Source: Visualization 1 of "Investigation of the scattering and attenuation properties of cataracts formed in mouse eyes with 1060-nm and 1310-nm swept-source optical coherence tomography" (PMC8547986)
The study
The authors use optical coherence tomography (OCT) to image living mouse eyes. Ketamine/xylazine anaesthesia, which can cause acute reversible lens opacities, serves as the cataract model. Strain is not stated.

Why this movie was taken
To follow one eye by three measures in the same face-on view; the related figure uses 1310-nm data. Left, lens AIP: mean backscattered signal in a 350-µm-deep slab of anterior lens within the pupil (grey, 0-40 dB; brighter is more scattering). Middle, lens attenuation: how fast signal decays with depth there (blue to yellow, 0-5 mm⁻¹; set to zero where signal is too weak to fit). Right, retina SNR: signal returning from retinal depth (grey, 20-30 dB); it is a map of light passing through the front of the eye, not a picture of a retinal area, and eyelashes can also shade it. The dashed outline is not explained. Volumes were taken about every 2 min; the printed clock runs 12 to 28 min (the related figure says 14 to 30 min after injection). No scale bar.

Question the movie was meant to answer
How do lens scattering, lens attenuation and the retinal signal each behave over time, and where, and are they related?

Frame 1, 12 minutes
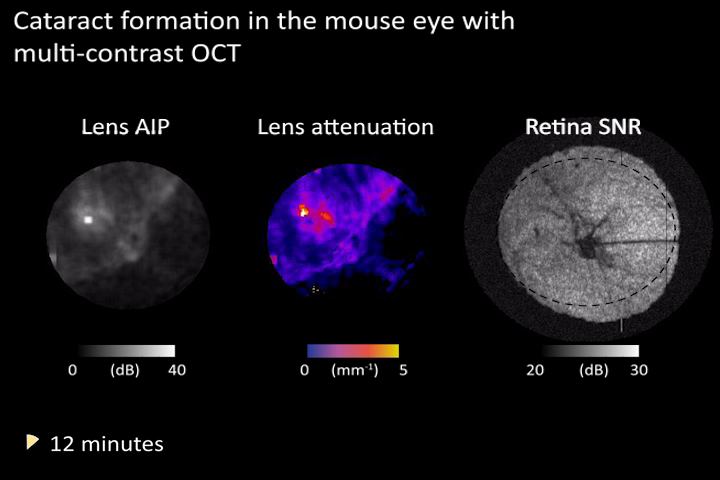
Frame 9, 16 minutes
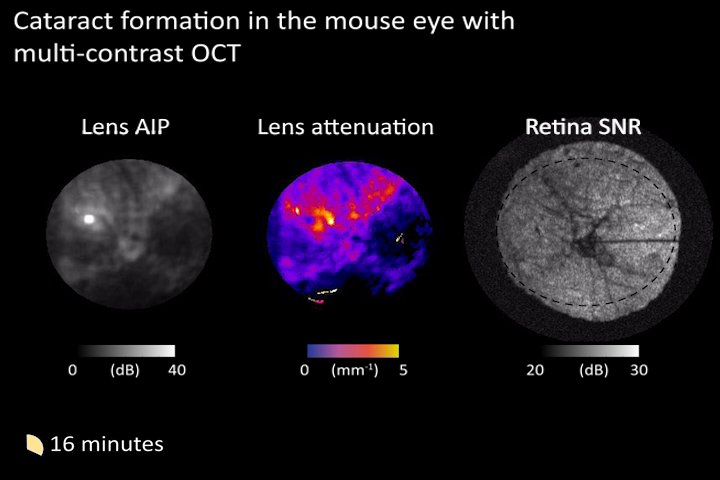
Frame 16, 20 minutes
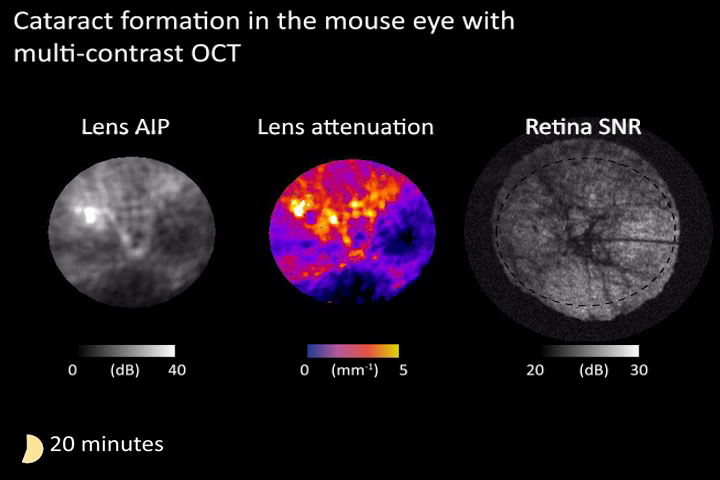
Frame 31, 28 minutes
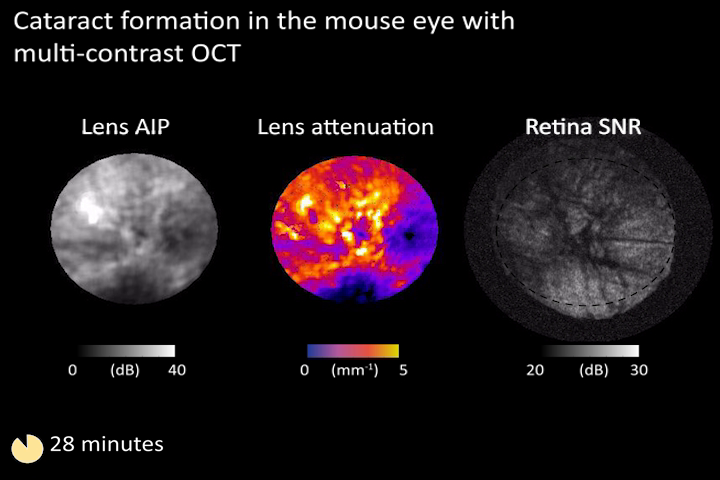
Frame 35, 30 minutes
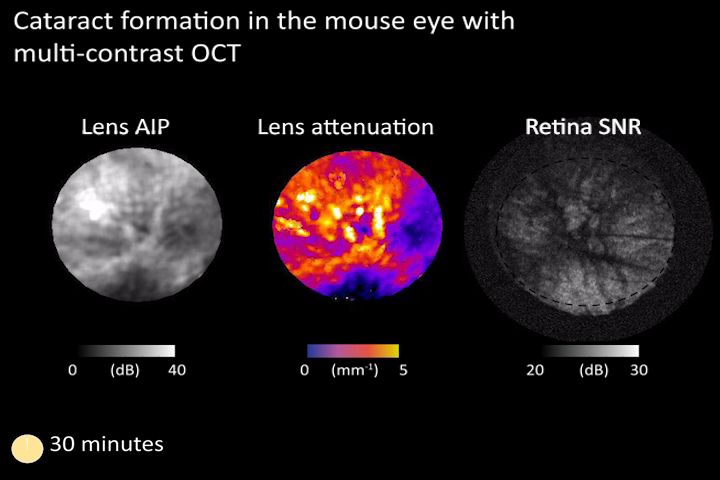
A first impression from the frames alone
A small window at the presumed suture junction stays clear while the fibres around it opacify group by group. Seen: a faint ring with a low centre is already present in backscatter at 12 min. Strong attenuation foci later surround it: the cloudy-side flank by 22-24 min, the clear-sector flank by 26-28 and below it at 28. The island itself stays low. From about 24 min a lobed bright clump stands out in the retinal map where the island should transmit, with dark flanks. Inference: fibre tips beside the junction become unevenly hydrated, while the junction or the cells there keep a more uniform index. A junction that spares itself is unexpected if sutures are simply the weakest point. The retinal window makes a pure fitting artefact unlikely.

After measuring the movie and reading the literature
Tiny central lens spot resists a spreading cataract
In the one mouse eye filmed, as a drug-induced cataract spreads, a tiny spot near the lens middle, beside a flaw present from the first scan, stays weakly scattering and keeps nearly its starting retinal signal while tissue around it turns cloudy.

Anaesthesia with ketamine and xylazine clouds the mouse lens within half an hour. In one filmed eye, the first reader saw a small island near the lens centre that stays clear, and a bright clump in the retinal light map where it should transmit. What cannot be tested here comes first: no depth profiles, suture stain, second beam angle or second eye are available, so cause and generality stay open.

The island is real, at 10 of 10 time points, and moves with the eye. Its backscatter rises from 6.6 to 10.1 dB; the ring around it from 10.5 to 20.8. Its attenuation stays below 0.9 per mm while the left flank exceeds 4.6 by 24 min and the right flank only at 28-30. One-side-then-the-other opacification is confirmed in the lens map.

The retinal map is a partly independent check. Fine structure shows it is mirrored left to right, best at 5 of 5 late times, although coarse correlation could not tell. Aligned with the centre left out, the island falls on a spot brighter than its surroundings, though three attenuation-based fits landed on its dimmer edge. It ranks at the 96-100th percentile at 7 of 7 times from 18 min, but only the 77th at 12 min. Its signal changes by -0.2 dB; equally bright pixels lose 1.7 +/- 0.5. That argues against a pure fitting or shadow artefact. Yet the clump is larger than the island and partly overlies strong attenuation, and retinal shading follows the flank order only loosely, so refraction may contribute.

The interpretation needs changing. The paper identifies the dark star in the first retinal map as a 'bubble-shaped lesion'. The registered island lies at its edge, and the ring is there at 12 min. Published cross-sections show a dark gap beneath the surface with scattering walls, later dark pockets among bright strands. The likeliest reading is the quiet interior or margin of an existing flaw, not a healthy junction protecting itself. The darkest part of the lesion stays dark. The readings are not exclusive: two-photon work finds voids where sutures meet in wild-type lenses, interpreted as tightly packed fibre ends. Whether such a core resists swelling is inference.

The source passages read do not mention sparing, although Fig. 6j displays a central zone of little change, part of which merely began dark. Earlier anaesthetic work describes opacity starting at the anterior centre. This remains one lens, one spot; sparing of suture junctions in general is a hypothesis.

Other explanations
1. Normal suture junction or central void of tightly apposed fibre ends that resists acute opacification (about 20%; overlaps with the best explanation). For: V-shaped arms meet there; voids at the suture conjunction occur in wild-type lenses. Against: ring and shadow exist at the first scan and the authors read a lesion. Suture position is unverified.
2. Refraction or micro-lensing by a bubble or curved surface (about 15%). For: the clump is bigger than the island, lobed, and partly over strong attenuation. Against: backscatter and attenuation are also low at the island. Not excluded.
3. Fit or shadow artefact (about 5%). For: attenuation lows also occur beside the bright reflex in this movie and a small central low shows in Fig. 5d. Against: here backscatter is also the lowest local contrast and retinal signal is locally high.
4. Chance overlap of the maps (about 5%). Against; but the time points are one eye and not independent.

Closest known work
Nearest: PMC13168428 (opened, passages): in vivo two-photon imaging of 4 wild-type and 4 KLPH-knockout lenses finds a central void where sutures meet, interpreted as mainly tightly apposed, membrane-intact fibre ends. Same: a distinct core at the suture conjunction. Left as new: behaviour of such a core, if this is one, during acute opacification, with its retinal transmission over time.
PMC8547986 (source, opened): same eye; lesion named, low-change centre visible in Fig. 6j but not discussed.
PMC6949082 (opened, passages): anterior cataracts of old mice from incomplete suture closure and epithelial detachment. Same: flaw at the anterior pole. Different: chronic, opaque, no spared core in the passages read.
PMC7081593 (opened, passages): anaesthesia-related opacity starts in the CENTRE of the anterior lens and spreads outward. Different: no clear central island mentioned in the passages read.
PMC4605377 (opened, passages): mouse lens scattering up 28.8% under hypertonic drops; no spatial sparing in the passages read.
PMC4519051 (abstract only): ketamine/xylazine corneal damage, not the lens pattern.

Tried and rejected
Unflipped and transposed retinal maps: coarse correlation ties them with or favours them over the flipped one (against the reading); fine structure rejects them. Fixed display artefact: the island moves with the eye. Noise floor: core 23.4 against 20.7 dB background. Clump as an exact image of the island: rejected, it is larger. Retinal shading as a strict copy of the flank sequence: not supported. A first registration run returned no output and was replaced by a check. Absolute size is not given because the movie has no scale bar. Attenuation above 5 per mm saturates, so late flank values are lower bounds; the retinal dB values rely on the printed 20-30 dB bar.

